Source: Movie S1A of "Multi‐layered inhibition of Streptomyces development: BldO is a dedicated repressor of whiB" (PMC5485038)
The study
The authors study development in the filamentous, spore-forming bacterium Streptomyces venezuelae, asking what the gene bldO, predicted to encode a transcription factor, does in it. They film several strains in the same microfluidic system.

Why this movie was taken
It is the wild-type reference for the other strains. Fresh spores were loaded into a microfluidic plate at 30°C under a constant flow of nutrient broth (DNB) and left about 2 h before imaging. The strain carries an FtsZ-YPet fusion (a fluorescent cell-division protein), but this file is the DIC (transmitted light) channel only, so no fluorescence is seen. Single panel, 100x objective, one image per hour, 28 frames, 00:00 to 27:00 (h:min after the first image, bottom left). No scale bar.

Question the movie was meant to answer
How do wild-type cells grow and change in form over this period, when do any changes appear, and how much of the biomass do they involve?

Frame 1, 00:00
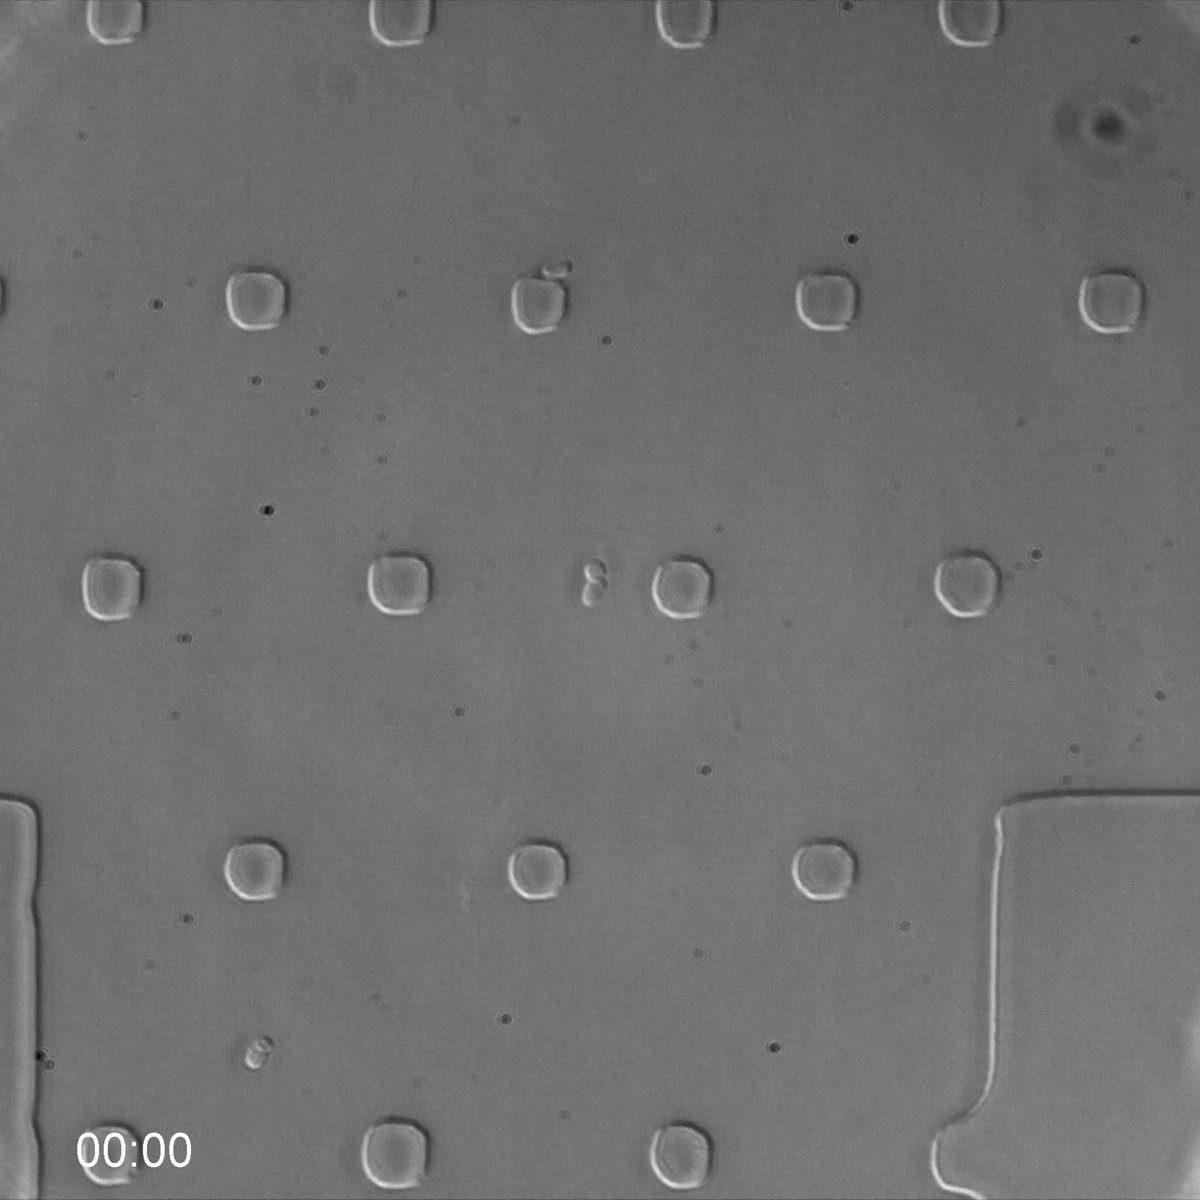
Streptomyces venezuelae grows as branching filaments (hyphae) rather than as separate dividing rods. In other work, a dormant spore takes up water, loses its refractility and sends out one or more germ tubes. Each tube extends at its tip, where the polarity protein DivIVA directs wall synthesis, and new tips arise as side branches. Vegetative hyphae divide only by occasional cross-walls. Later, regulators led by BldD release the developmental genes, FtsZ assembles into ladders of rings, and the filaments are cut into chains of spores. Unusually, this species can sporulate in liquid, so the whole cycle can be followed under flow. The movie sets the wild-type timetable against which the role of BldO can be judged; without the FtsZ-YPet channel, division must be inferred from cell shape.

At present the culture is at the very start of that cycle. About three small founder groups are trapped in the chamber, one of them against a support post, and the rest is empty of biomass. They are short, rounded or slightly elongated bodies, some paired, with no long hyphae. After about 2 h in broth they are probably swollen spores beginning to germinate, although adjoining spores could also give the elongated outlines.

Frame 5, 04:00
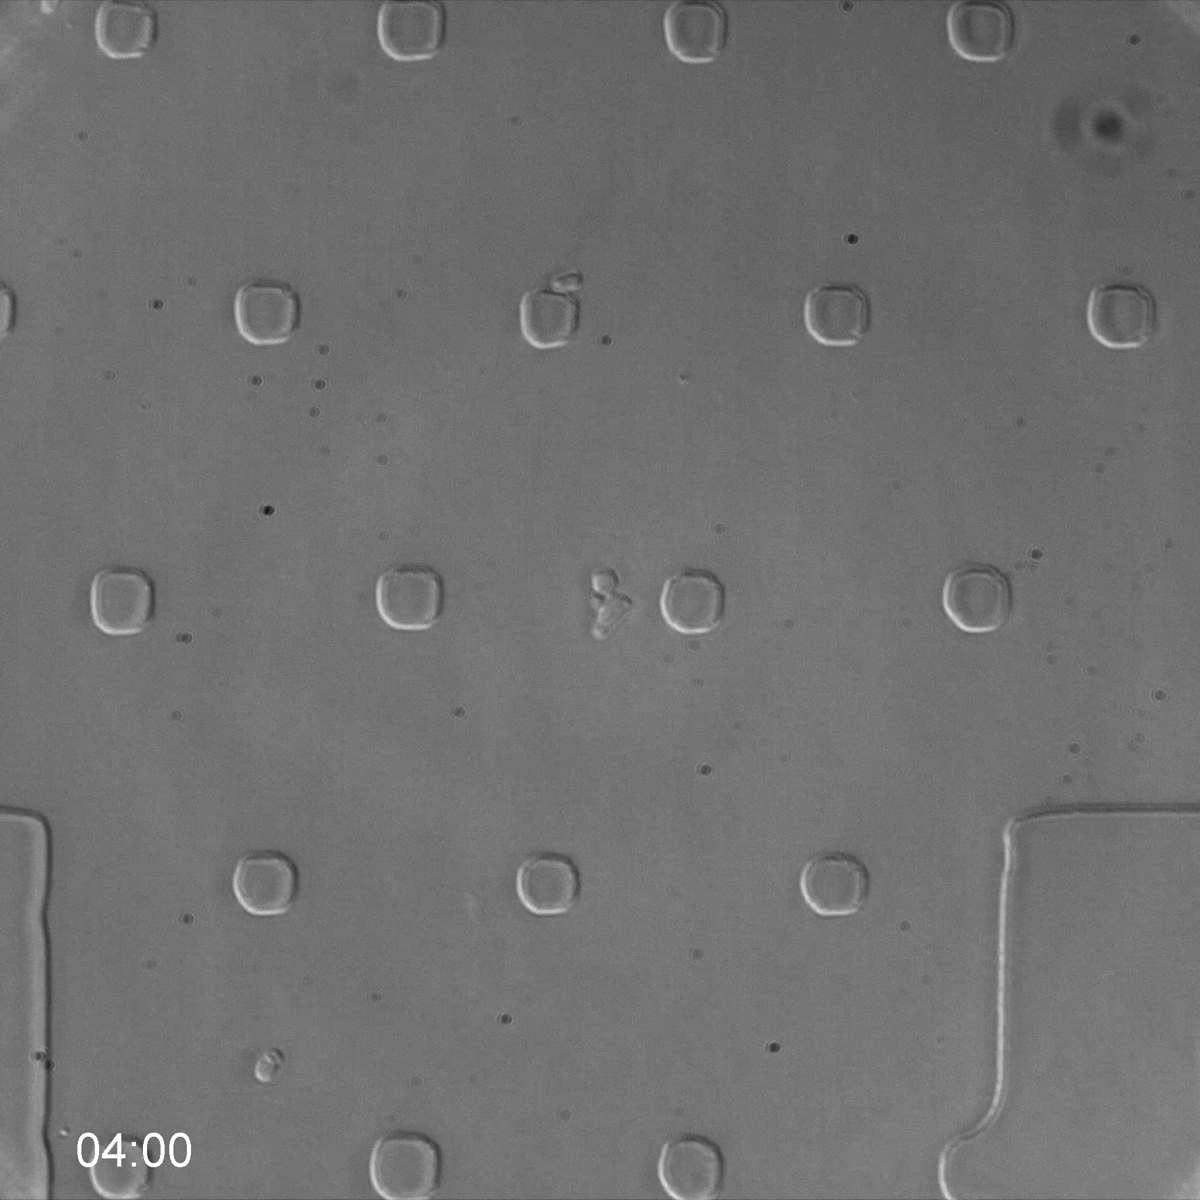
Germination is getting under way, but slowly and out of step. In the founder group out in the open chamber, the spores kept their compact, rounded outline for about three hours, changing only slightly. By 04:00 the lower part of the group has put out short projections, one pointing toward the neighbouring post and one away from the rounded body that remains at the other end. These are probably the first germ tubes, emerging where DivIVA has gathered and focused new wall synthesis, although a slight rearrangement of touching cells could add to the new outline.

The pair near the chamber's lower edge has hardly changed, and the group against the post shows at most slight reshaping. The long lag probably reflects rehydration and restarting metabolism before a growing tip is set up. Spores under the same flow differ in timing, so the lag is probably set partly within each spore. Biomass is still negligible, and no hyphae have formed.

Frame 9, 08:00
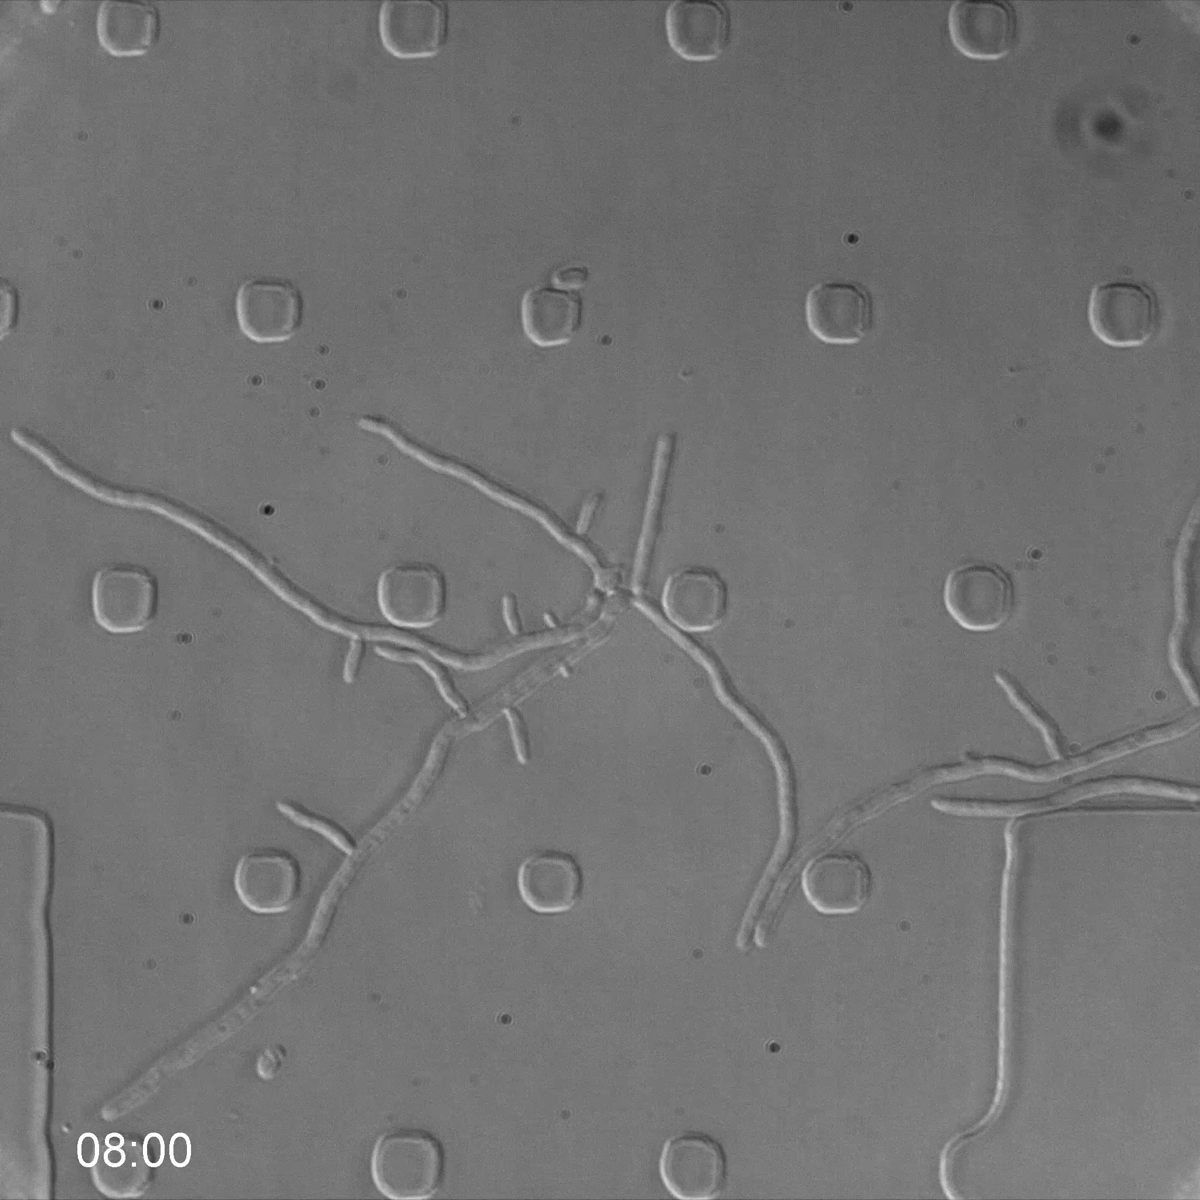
The open-chamber founders have switched from germination to fast vegetative growth. Two germ tubes were clearly extending by 05:00, the projection toward the post was growing out by 06:00, and the rounded body had sent out its own hypha by 07:00. This makes rearrangement of touching cells an unlikely explanation for the projections at 04:00.

The longest hyphae advance further each hour, and the bend in the lower hypha stays put while its tip moves on, as expected if new wall is inserted only at the tip. By 08:00 short side branches have appeared behind the tips. In other work, such branches arise where DivIVA foci form on the lateral wall, multiplying growth sites so that biomass rises roughly exponentially.

Hyphae from founders outside the view entered after 05:00, so not all biomass is local. The pair near the lower edge and the group at the post still show no outgrowth: dormant, delayed or dead. No fragmentation or spore chains are visible.

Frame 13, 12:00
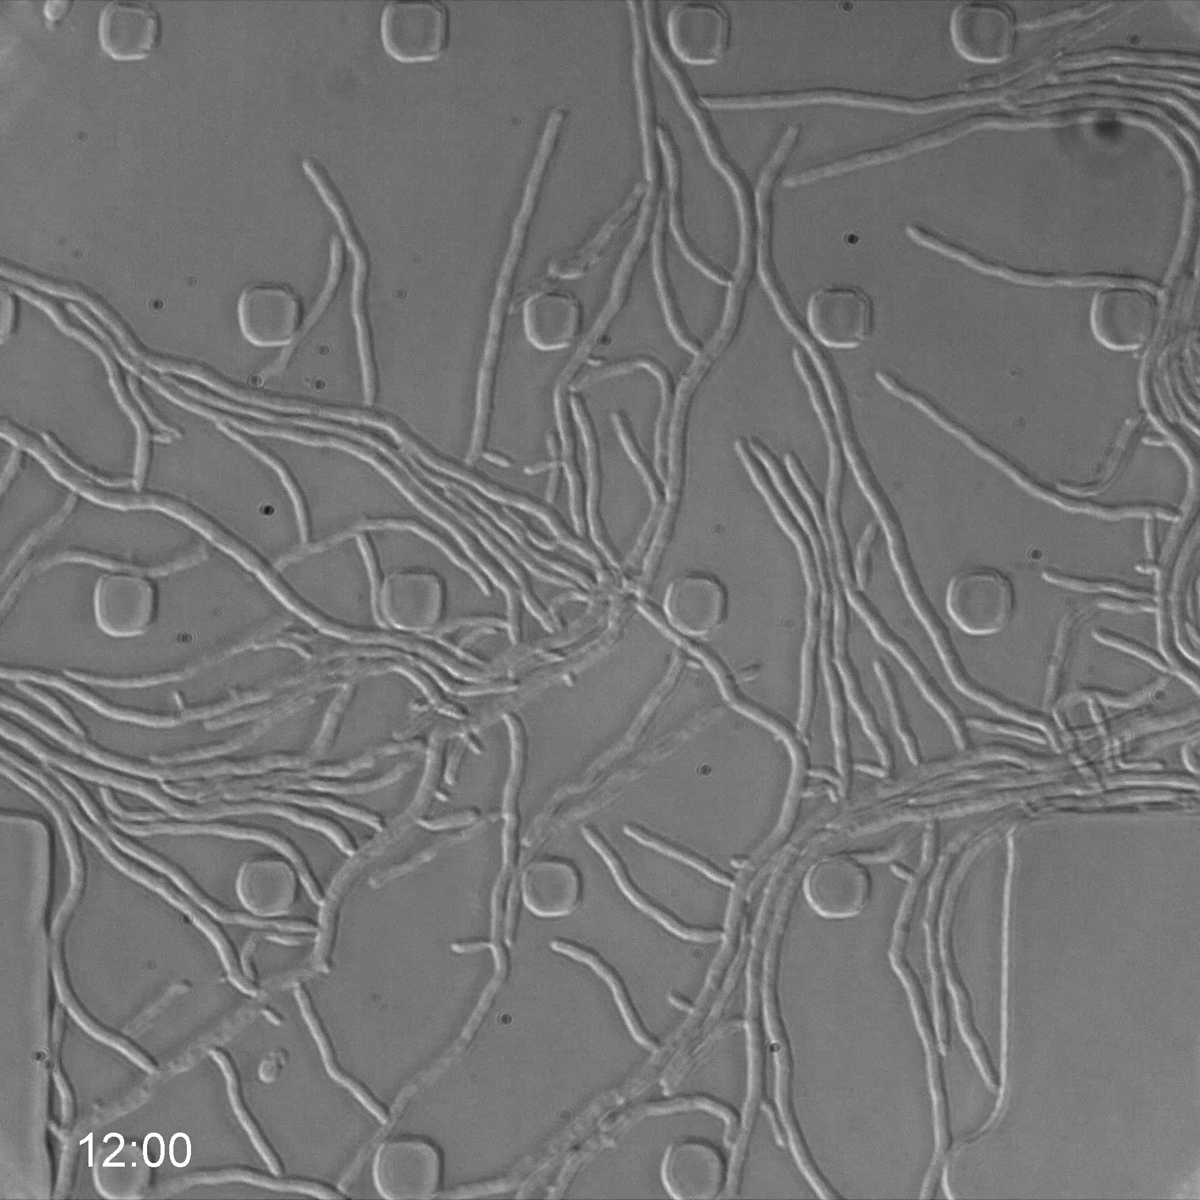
The colony is now in rapid vegetative growth, with side branches doing most of the work. Stubs seen at 08:00 have become long hyphae that bear their own branches, so the number of growing tips keeps rising while the parent filaments stay largely in place. This fits new wall going in at DivIVA-marked tips, and by 12:00 the mycelial network covers nearly half of the open chamber, helped by hyphae from founders outside the view. Many branches run side by side in loose bundles, probably steered by neighbours, posts and flow. Nothing grows between 08:00 and 09:00, and the hypha-covered area then rises about 2.4-fold by 10:00, an ordinary hour's growth. A repeated image is therefore likelier than a synchronous pause, and later clock times may run about an hour high.

The founder at the post was delayed rather than dead: still compact at 09:00, it carries a clear germ tube by 10:00, about six hours behind the first, and a second outgrowth by 12:00. The lower pair remains inert. Hyphae look smooth and continuous, and the FtsZ-YPet images taken of this same field show only scattered single rings at 12:00, the pattern of vegetative cross-walls (PMC6428758), so there is no sign of sporulation.

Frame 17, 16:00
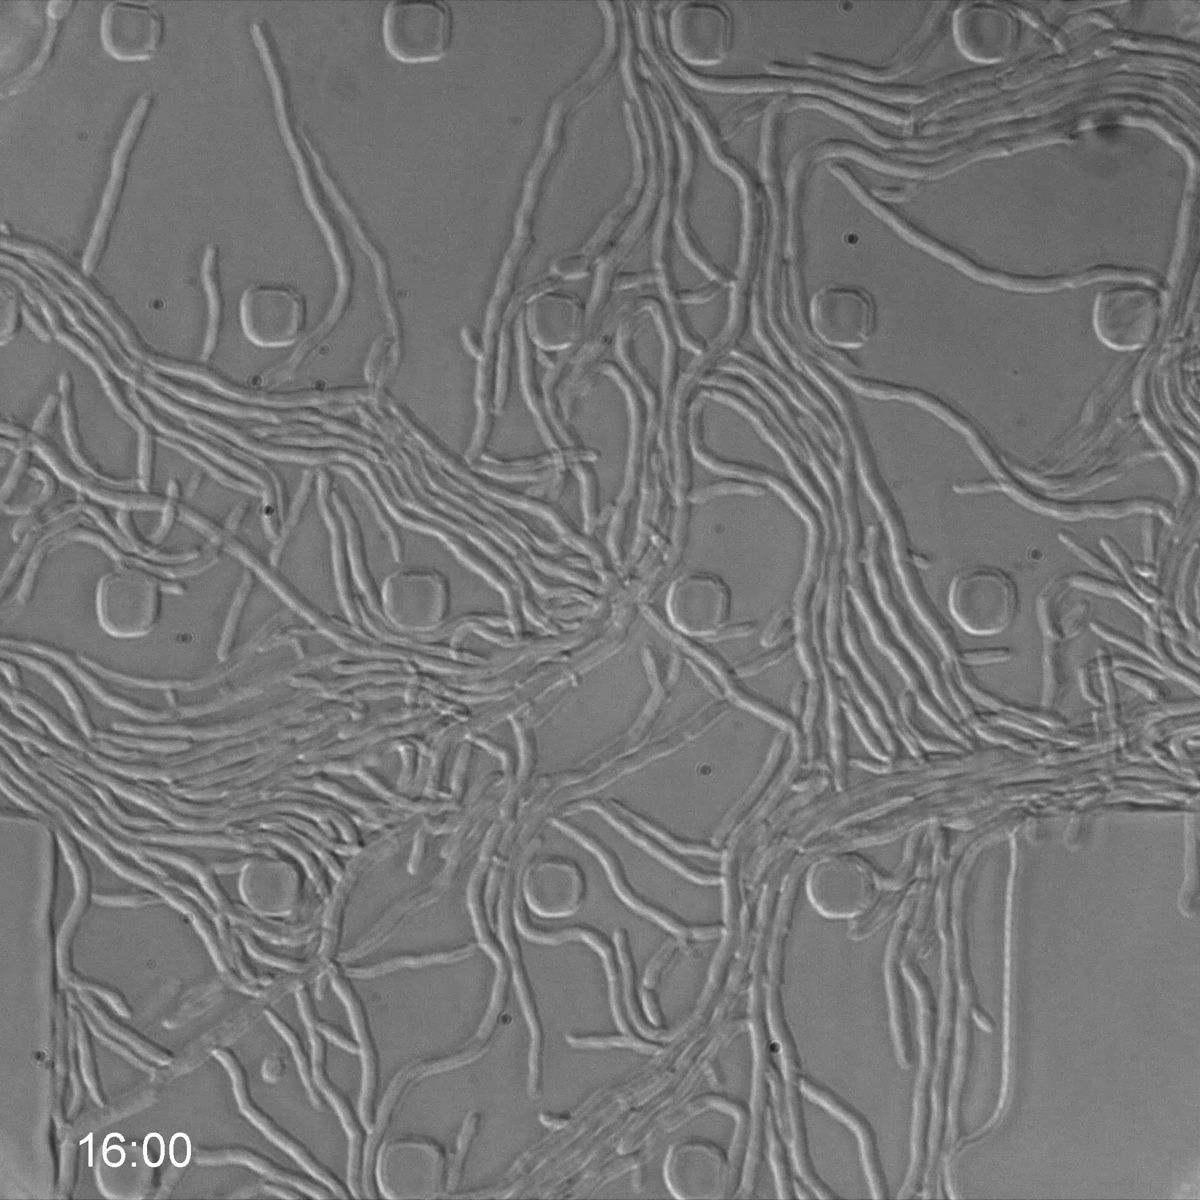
Development has begun in a few filaments while the rest of the mycelium thickens vegetatively. Side branches add parallel hyphae along existing trunks, so by 16:00 the loose bundles have become dense mats several filaments wide, probably because branch sites multiply along older walls and neighbours, posts and the shallow chamber guide the new tips.

The FtsZ-YPet images of this same field report what DIC does not yet show. By 14:00 one long filament along the upper right trunk carries a ladder of rings about one hyphal width apart; an arched hypha beside the central bundle follows at 15:00 and filaments in the upper central trunk by 16:00. Such ladders mark sites of sporulation septa, unlike the single rings of cross-walls elsewhere (PMC6428758). These filaments still look smooth or nearly so, so ring assembly comes before visible division.

Growth is no longer uniform. One branch in the left-hand network stops after 14:00. The long hypha in the upper open area slows sharply by 16:00 with only isolated rings, while its younger neighbour still extends, which argues for local arrest rather than general starvation or sporulation. The filament alongside it stopped after 13:00, lost its cytoplasmic FtsZ-YPet signal by about 15:00 and is thinning, so it has probably lysed. The lower founders remain inert.

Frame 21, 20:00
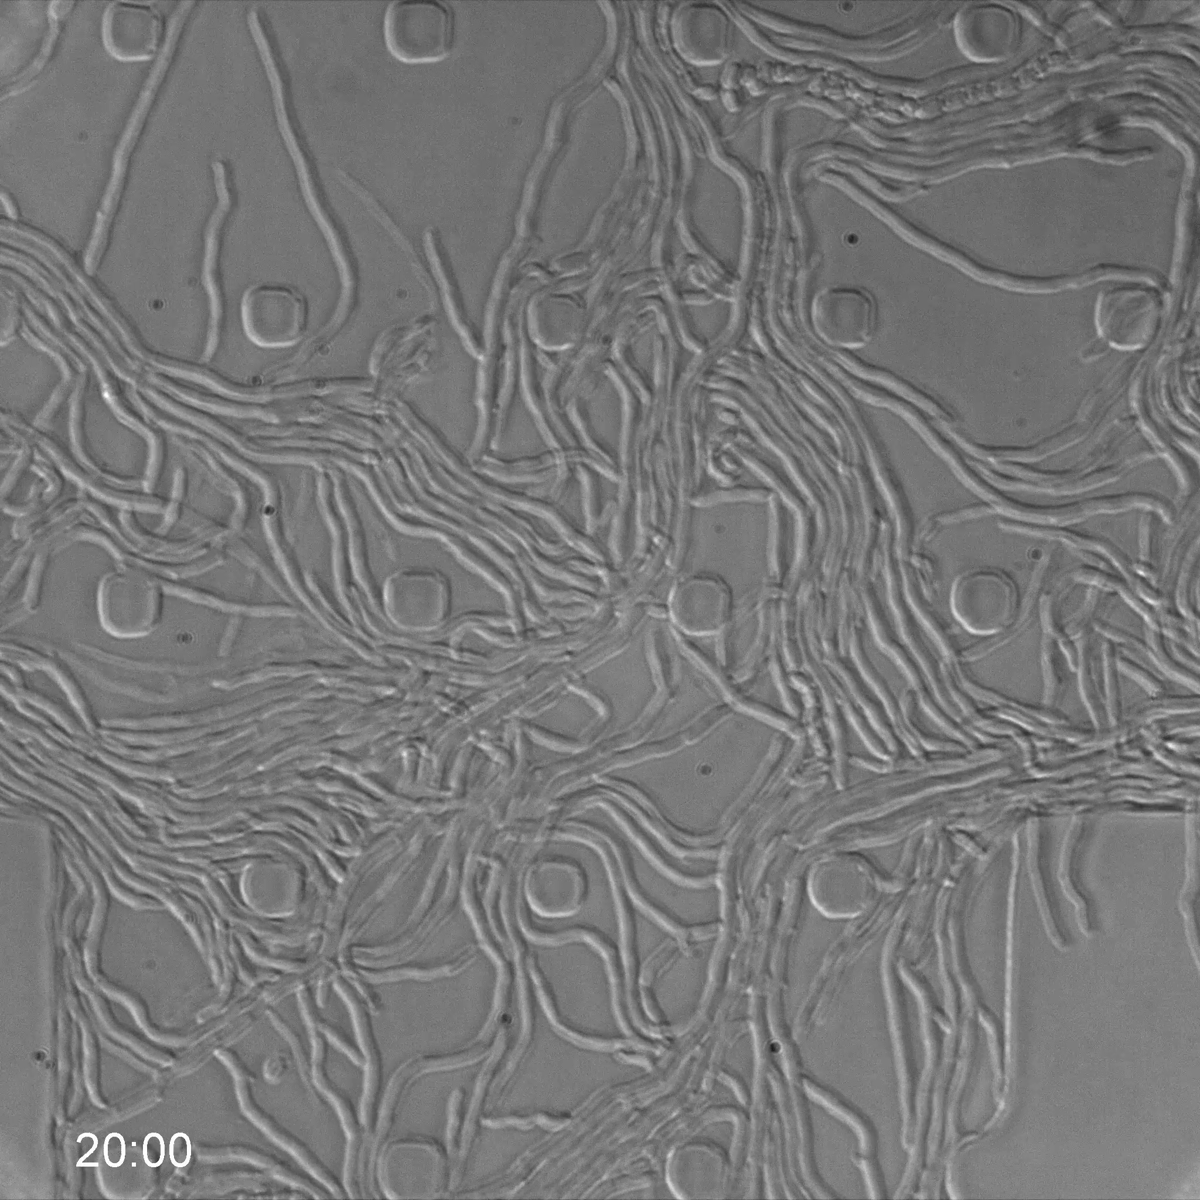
Sporulation is now visible as a change of shape, in a small part of a mycelium that otherwise keeps growing. The filament along the upper right trunk that bore an FtsZ ladder from 14:00 becomes by 17:00 a zigzag of short compartments hinged at sharp angles, and by 20:00 much of it is a regular row. The roughly three hours between rings and compartments is probably the time needed to build and constrict the septa. Septation therefore explains this strand better than buckling under crowding.

The arched hypha beside the central bundle, laddered since 15:00, breaks up around 18:00 and curls by 19:00, so rings came before coiling. A filament lower in that bundle turns beaded from 18:00, and two in the upper central trunk do so by 20:00. The FtsZ-YPet images of this field show further ladders to 19:00, when about a fifth of detected rings lie in them. Ladder rings are packed more closely than cross-walls, so the share of hyphal length is smaller, and most hyphae remain smooth.

The long hypha between the upper posts has barely advanced since 16:00 and shows only isolated rings, which fits arrest. The filament beside it shrivels to a faint line while its neighbour stays sharp, so lysis explains it better than focus. The short hypha nearby still lengthens.

